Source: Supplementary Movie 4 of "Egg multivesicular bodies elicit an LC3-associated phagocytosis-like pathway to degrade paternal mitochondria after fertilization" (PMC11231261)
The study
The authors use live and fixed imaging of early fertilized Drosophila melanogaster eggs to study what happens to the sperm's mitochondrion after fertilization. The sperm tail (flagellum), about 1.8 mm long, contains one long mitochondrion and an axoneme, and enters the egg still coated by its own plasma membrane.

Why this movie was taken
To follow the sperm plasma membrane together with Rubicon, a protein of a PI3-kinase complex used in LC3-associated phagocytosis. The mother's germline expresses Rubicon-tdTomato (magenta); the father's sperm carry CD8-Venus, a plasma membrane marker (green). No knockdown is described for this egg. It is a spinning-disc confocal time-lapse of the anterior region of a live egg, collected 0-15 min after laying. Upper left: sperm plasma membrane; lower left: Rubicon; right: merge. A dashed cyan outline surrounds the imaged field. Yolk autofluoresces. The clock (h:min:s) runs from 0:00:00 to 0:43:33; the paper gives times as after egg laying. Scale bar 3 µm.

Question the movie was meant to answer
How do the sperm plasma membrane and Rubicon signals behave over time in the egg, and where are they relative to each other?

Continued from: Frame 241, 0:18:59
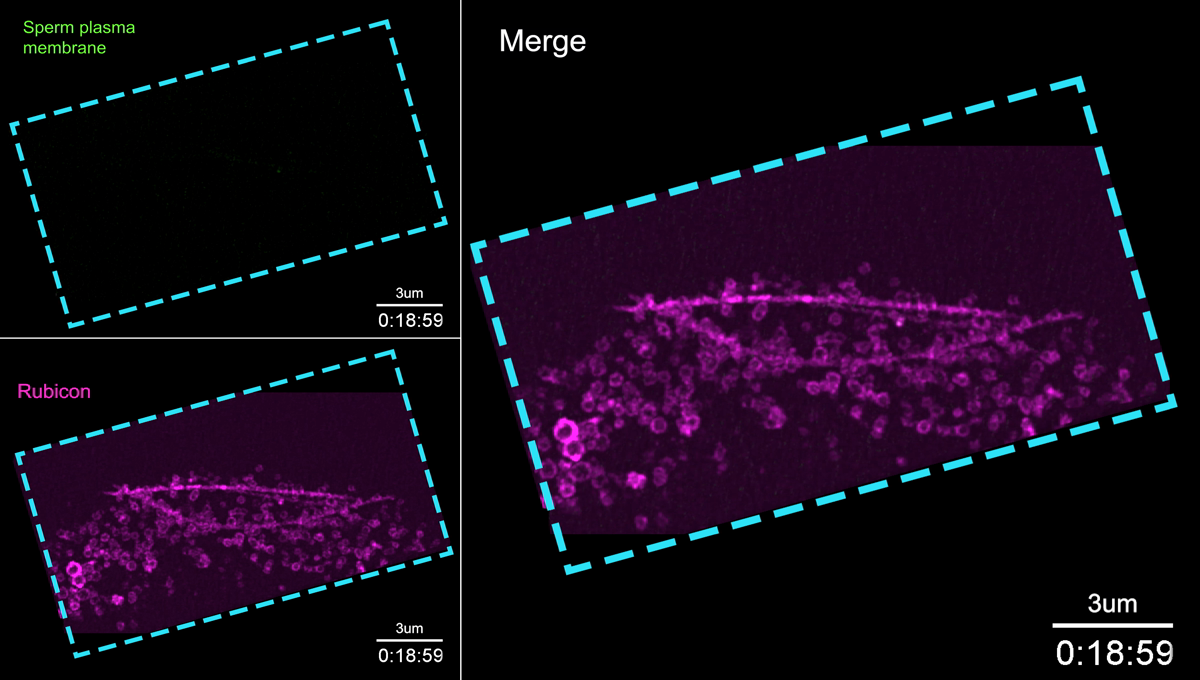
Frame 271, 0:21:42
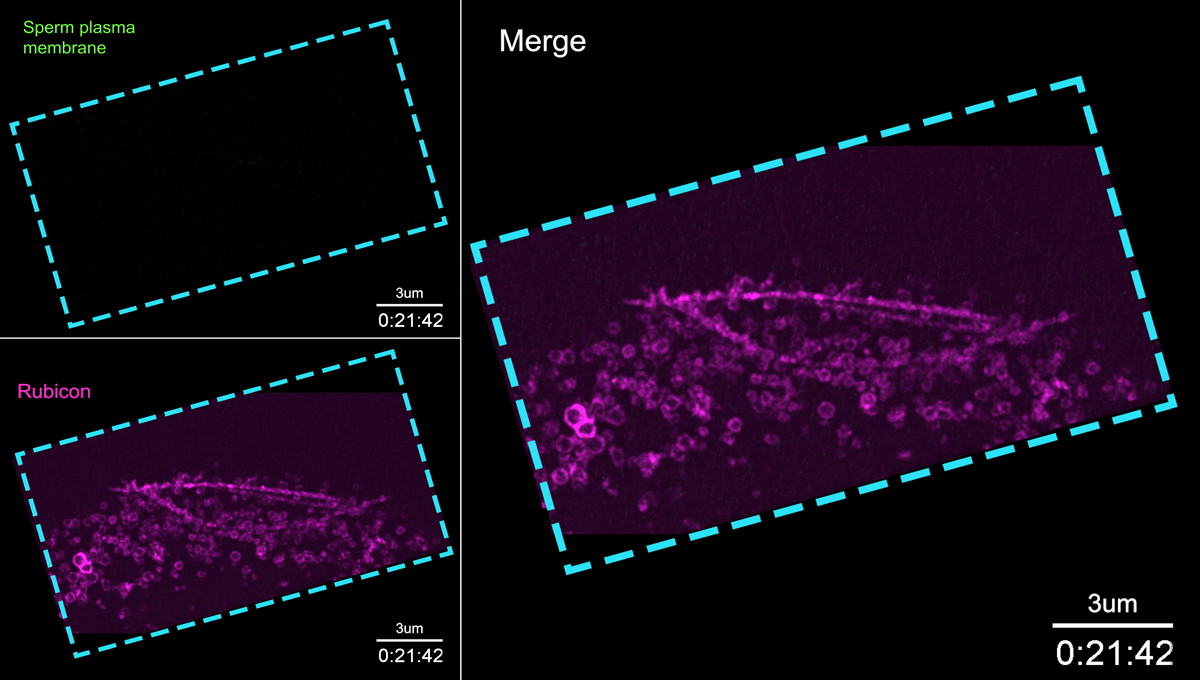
The egg still maintains a Rubicon coat on the flagellum at 0:24:25, and the lower stretch has not simply gone on losing it. One oblique part of that stretch, running down from where it meets the upper one, is again a distinct line, while its middle remains hidden among rings. This weakens my earlier suggestion of progressive coat breakup: tilt and masking by vesicles probably explain at least part of the fading, though local loss in the middle remains possible. The upper coat is still continuous but looks more beaded. The third strand now runs clearly alongside it and still shows a faint line of CD8-Venus, which fits another tail fold entering the plane better than new coat assembly.

The two large, bright Rubicon rings stay pressed against each other with separate lumens, so they may be tethered, but they have not fused. The rosette has loosened rather than become one larger ring, giving no support for fusion there. The bright Rubicon spot with its Venus speck is gone, leaving its identity unresolved, and the upper and lower stretches show no clear return of CD8-Venus.

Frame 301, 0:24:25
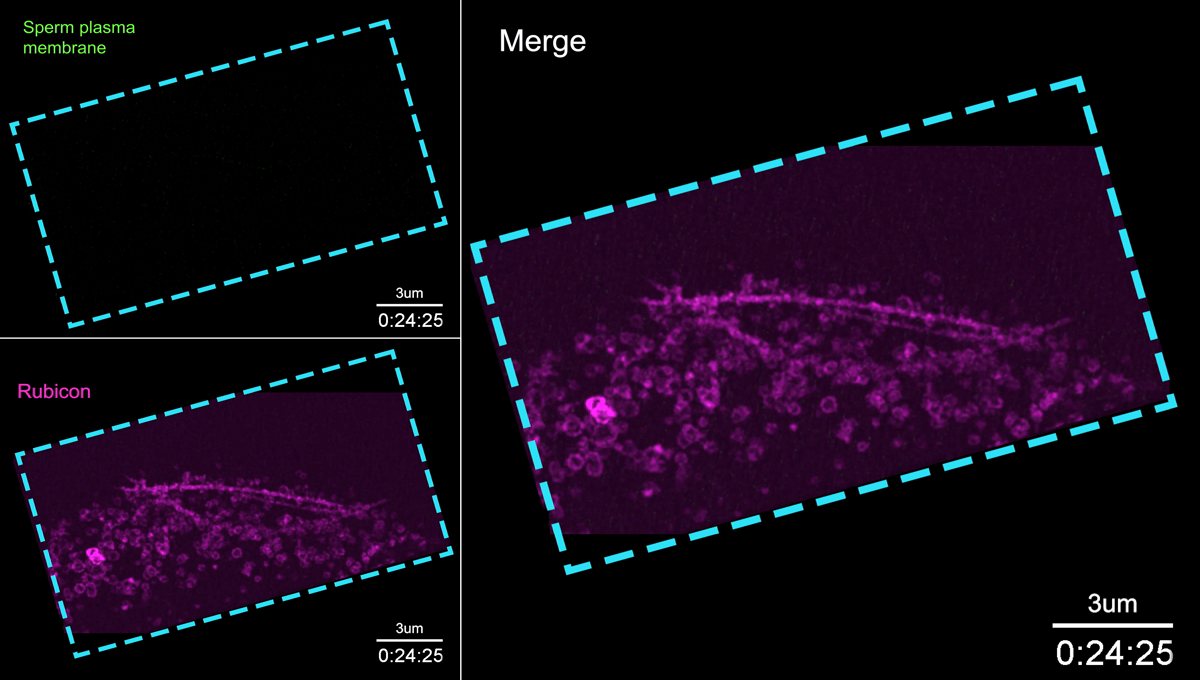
The egg keeps its Rubicon coat on the upper stretch of flagellum at 0:27:08, more than 20 minutes after that stretch lost most of its CD8-Venus, so Rubicon is held there long after the paternal marker has nearly gone. The coat is not unchanged: it has lost about two fifths of its brightness since its peak at 0:08:08, while free Rubicon rings are about as bright as they were then. Bleaching should dim both, so Rubicon is probably already leaving the tail slowly, unless the tail is drifting from focus. The third strand still runs closely beside it, its Venus now barely above background, consistent with two neighbouring tail folds that both shed the marker.

The lower stretch is again harder to follow: only a shorter, softer part of its oblique segment remains, and beyond it there are scattered rings rather than a line. Because this stretch has faded and reappeared before, movement in depth remains at least as likely as coat loss.

The two bright Rubicon compartments have become one compact, intense clump with small, irregular lumens. They may be compressing or remodelling their membranes, but a section through their edges would look similar. Simple fusion should leave a larger single ring, which is not seen.

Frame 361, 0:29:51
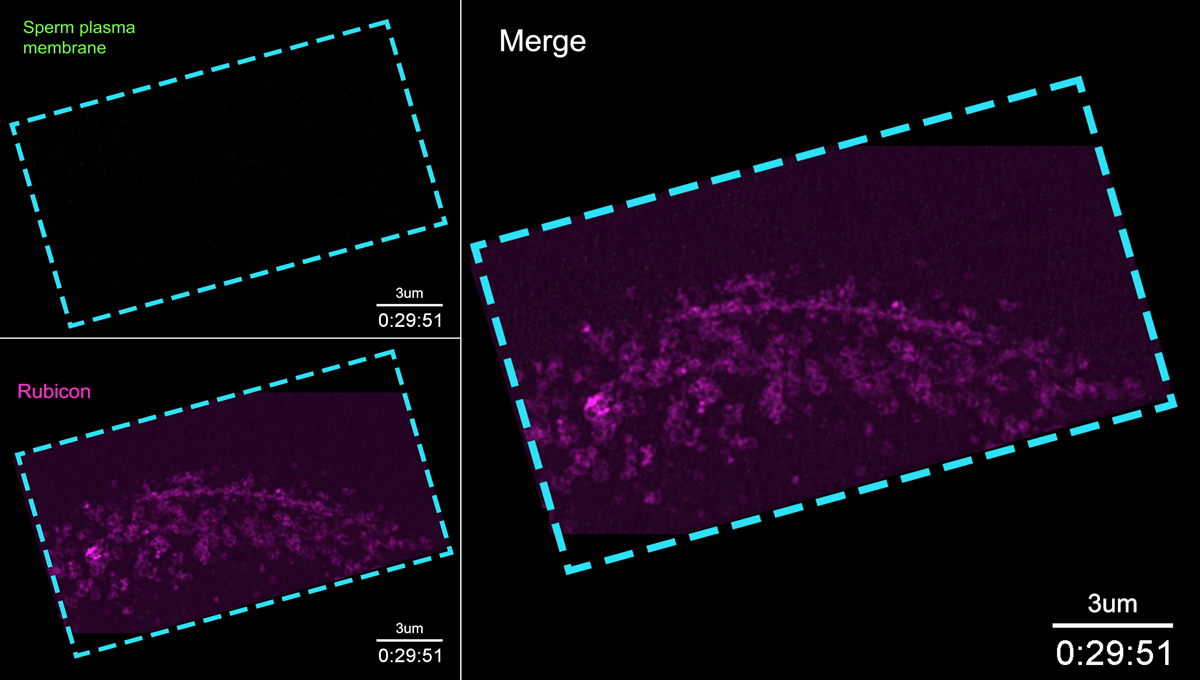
The egg's Rubicon coat is now weakening even on the flagellar stretch that had held it longest. The upper line turns beaded by 0:29:51, then by 0:32:33 becomes thinner, dimmer and traceable over a shorter length, while the neighbouring strand and the lower oblique segment are lost from clear view. Over these two steps the line loses over a third of its Rubicon and the free rings about a fifth. Bleaching or focus must therefore contribute, but Rubicon is probably also leaving the tail, or the coat is breaking up.

The maternal compartments also change arrangement: many separate, hollow rings give way to irregular, grape-like clusters, some lying against the outer side of the upper stretch. This change is already under way at 0:29:51, when some lumens are still sharp, so vesicles are probably tethering together, although fusion is unresolved.

The bright clump again shows separate lumens at 0:29:51, so its earlier compact look was probably a section effect rather than fusion; it then becomes ragged and dimmer. CD8-Venus no longer stands out clearly along the tail, so the clusters cannot be linked to sperm membrane.

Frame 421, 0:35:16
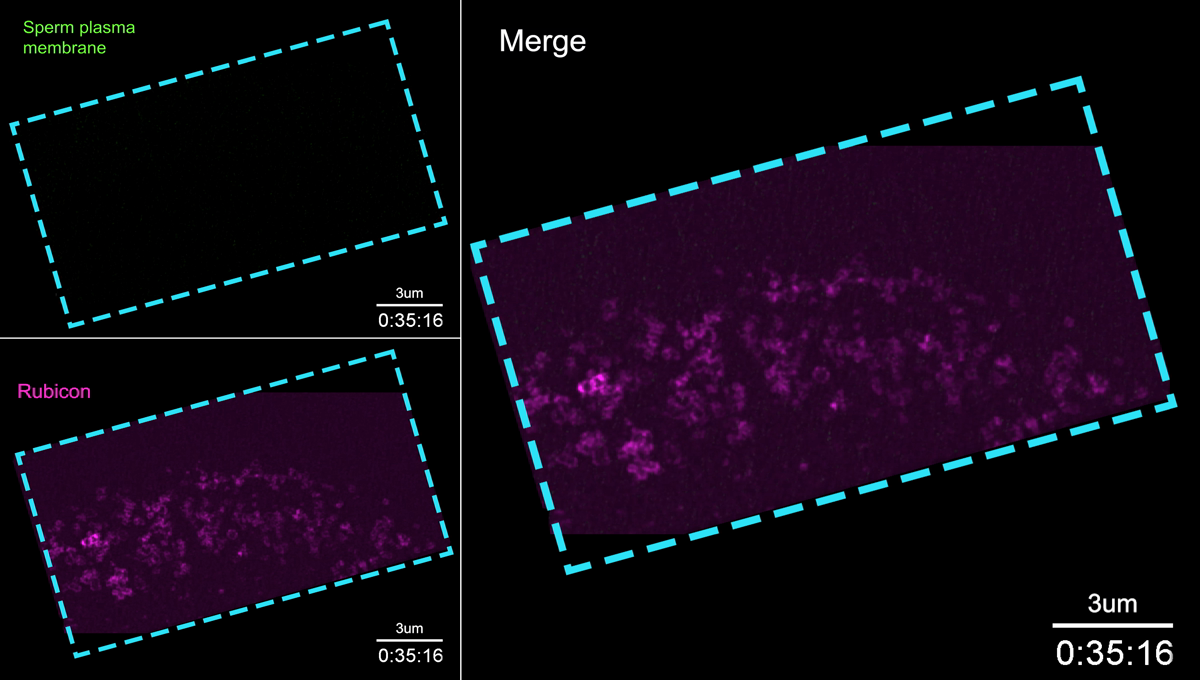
The egg's Rubicon coat on the upper flagellar stretch is losing its continuity. At 0:35:16 it could still be followed as a thin, beaded line with ring clusters on its outer side; by 0:38:03 only a broken arc of puncta and small rings follows roughly that course. Rubicon probably leaves the tail as the surrounding compartment matures and its PI3P is turned over, or the coat itself breaks into vesicles. However, the tail could also be leaving the plane, and no piece is seen pinching off. Some rings keep hollow centres, so blur alone is a poor explanation, although bleaching may add to the dimming.

Maternal compartments also thin out into separate, grape-like groups with emptier cytoplasm between them, consistent with continued tethering or with fewer lying in this plane. The bright clump looks compact at 0:35:16, then shows separate lumens again, which strengthens the section-effect reading over fusion. CD8-Venus is not detectable here, so these groups cannot be shown to carry sperm membrane.

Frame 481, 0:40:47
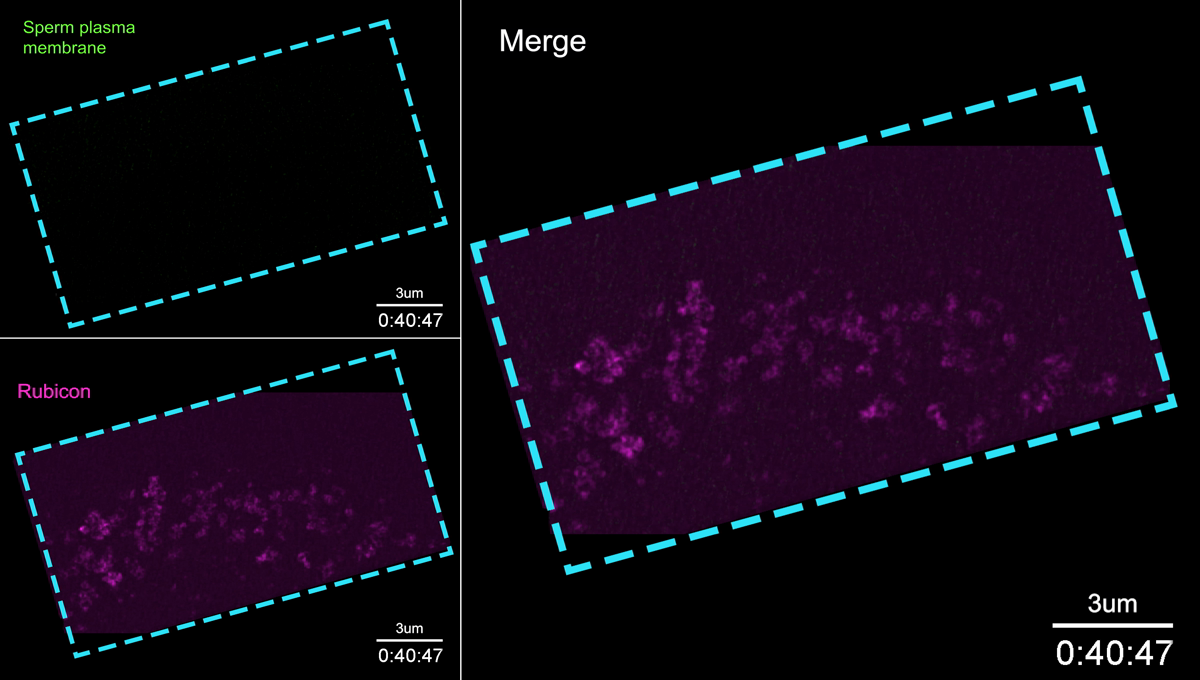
The egg no longer shows a Rubicon-coated flagellum in this plane. By 0:40:47 the broken arc of the upper stretch has given way to a few faint, scattered rings, and by 0:43:33 no line can be traced. Hollow rings are still resolved at 0:40:47, so blur alone does not explain the loss. Rubicon may have left the tail or its coat may have broken up, but the tail could equally have moved out of the plane, and no yolk or CD8-Venus is visible to mark its position. In a wider view of another egg from this study, Rubicon also fades from the tail folds between about 34 and 41 min while its vesicles remain, which makes real loss more likely, although that whole signal dims too.

Rubicon persists on the maternal compartments, now mostly in clusters with fewer lone rings between them. Loose groups beside the former bright clump draw into an elongated column by 0:40:47, which narrows by 0:43:33 while keeping many small lumens. These vesicles are probably tethered, perhaps along an unseen tail segment or cytoskeletal track. The bright clump loosens into a dimmer, grape-like group, again favouring clustering over fusion.

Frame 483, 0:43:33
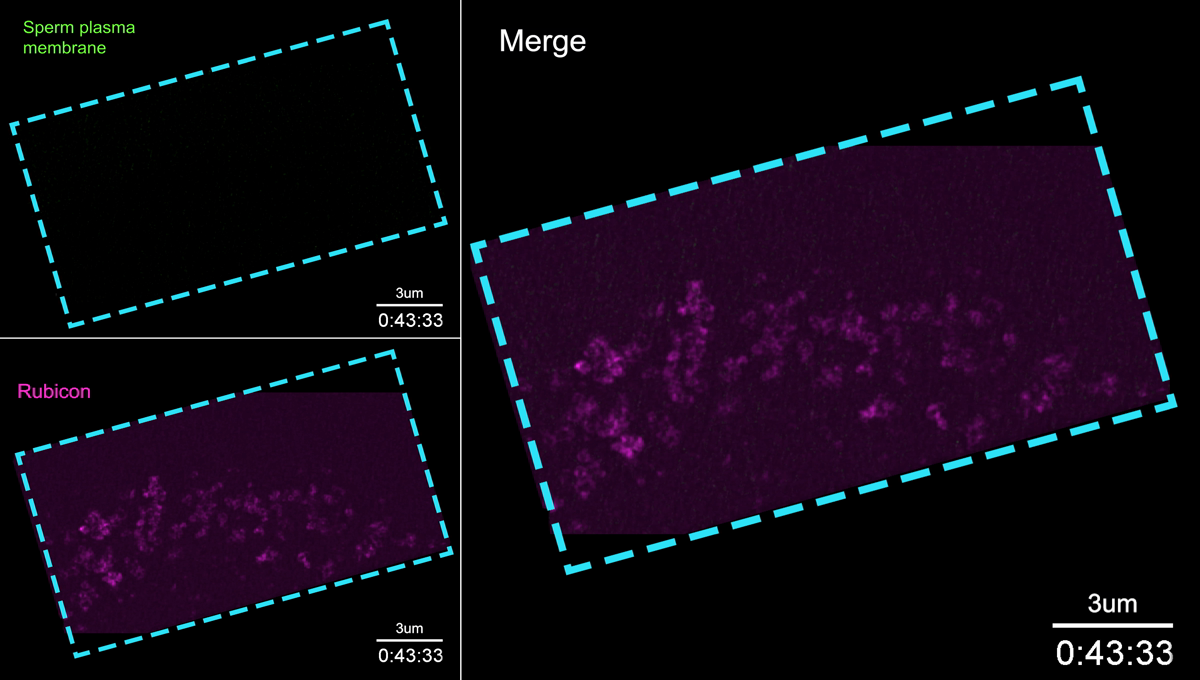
The egg shows no change here because no time has passed: this is the same 0:43:33 picture as in the previous note, which came on screen one frame before the clock advanced. The identical clusters and lumens are therefore no evidence that the vesicles have become immobile or that Rubicon has reached a steady level.

The movie ends with Rubicon on dim, clustered maternal compartments and with neither a coated flagellum nor CD8-Venus detectable in this plane. Across the sequence, Rubicon overlapped the sperm membrane at the start, increased on the tail while its marker fell, and outlasted most of that marker by more than 20 minutes, consistent with Rubicon sitting on egg-derived membrane while the paternal membrane is dismantled. Bleaching or acid quenching of Venus remains possible, and the late loss of the Rubicon coat cannot be separated in this movie from the tail leaving the plane.

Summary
The fly egg treats the sperm tail as an engulfed target. In related LC3-associated phagocytosis, Rubicon directs a Vps34 complex to the membrane enclosing such a target [PMC10227080]. At 0:00:00 maternal Rubicon already lines the visible flagellar stretches, overlapping a nearly continuous paternal CD8-Venus membrane. Venus on the upper stretch falls to under half by 0:02:43, about a sixth by 0:05:26 and a few per cent by 0:08:08; the lower stretch follows one step later, from about half at 0:05:26 to a twentieth at 0:08:08. Over the same minutes Rubicon on both grows to about one and a half times its starting level or more, although free Rubicon rings end no brighter. From 0:13:34 to 0:21:42 small hollow Rubicon compartments, probably maternal endosomes or multivesicular bodies, are plentiful around the tail. The lower coat fades and partly reappears, so depth matters. The upper coat lasts longest: it dims slowly from 0:08:08, is thin and beaded by 0:32:33, broken by 0:38:03 and untraceable by 0:43:33. Meanwhile free compartments give way to grape-like clusters. Paternal membrane is probably dismantled inside an egg-derived Rubicon sheath, but the movie does not show whether the sheath or the sperm's own machinery causes this, and neither LC3 nor mitochondrial destruction is visible.

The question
The movie answers this partly. Colocalisation at the start is clear: at 0:00:00 Rubicon follows CD8-Venus along the flagellum, although resolution cannot tell sperm membrane from closely apposed egg membrane. The order is also clear: most Venus is lost by 0:08:08, leaving only a trace for some minutes more, whereas Rubicon still coats both stretches at 0:10:51 and the upper one at 0:32:33. Whether Venus loss means membrane breakdown is unresolved here, because bleaching or acid quenching could contribute, but breakdown soon after entry fits other work: sperm lacking Misfire keep their membrane marker for at least 20 min [PMC1853072]. Rubicon's late departure (0:38:03-0:43:33) is also uncertain, since the tail may leave the plane; a wider view of another egg in this study, where tail coats fade between about 34 and 41 min, supports real loss. Rubicon's first recruitment precedes the movie. Times here follow the clock each picture keeps; the clock advances one frame after the picture, so the last two notes share the 0:43:33 picture.

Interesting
Neighbouring stretches lost CD8-Venus about one interval (2 min 43 s) apart, and a third strand, probably another tail fold, still carried a weak Venus line from 0:18:59 to 0:24:25. Breakdown or acidification may proceed segment by segment. Confidence is moderate, because strand identity is uncertain. An acid-resistant membrane tag, a pH sensor and full-depth imaging would test this, and Misfire-deficient sperm would show whether the Rubicon coat grows without membrane breakdown.

Rubicon rings became about twice as dense near the tail as farther away by 0:16:16, then grouped into clusters after about 0:29:51. Maternal compartments may gather at the target, then tether or remodel as it is processed. I am fairly sure of the rearrangement in this plane, but not of its link to the tail: in another egg of this study Rubicon vesicles clear from the whole core over the same minutes. Volumetric tracking in fertilised and unfertilised eggs, with Rab5, Rab7 and PI3P markers, would help; electron microscopy could separate tethering from fusion.

Two unusually bright Rubicon compartments stayed close together from about 0:18:59, appearing compact and then separate again. They may be a stable docked pair that remodels without fusing. Confidence is low with one example and section effects; rapid three-dimensional imaging with a lumenal content-mixing assay would test it.

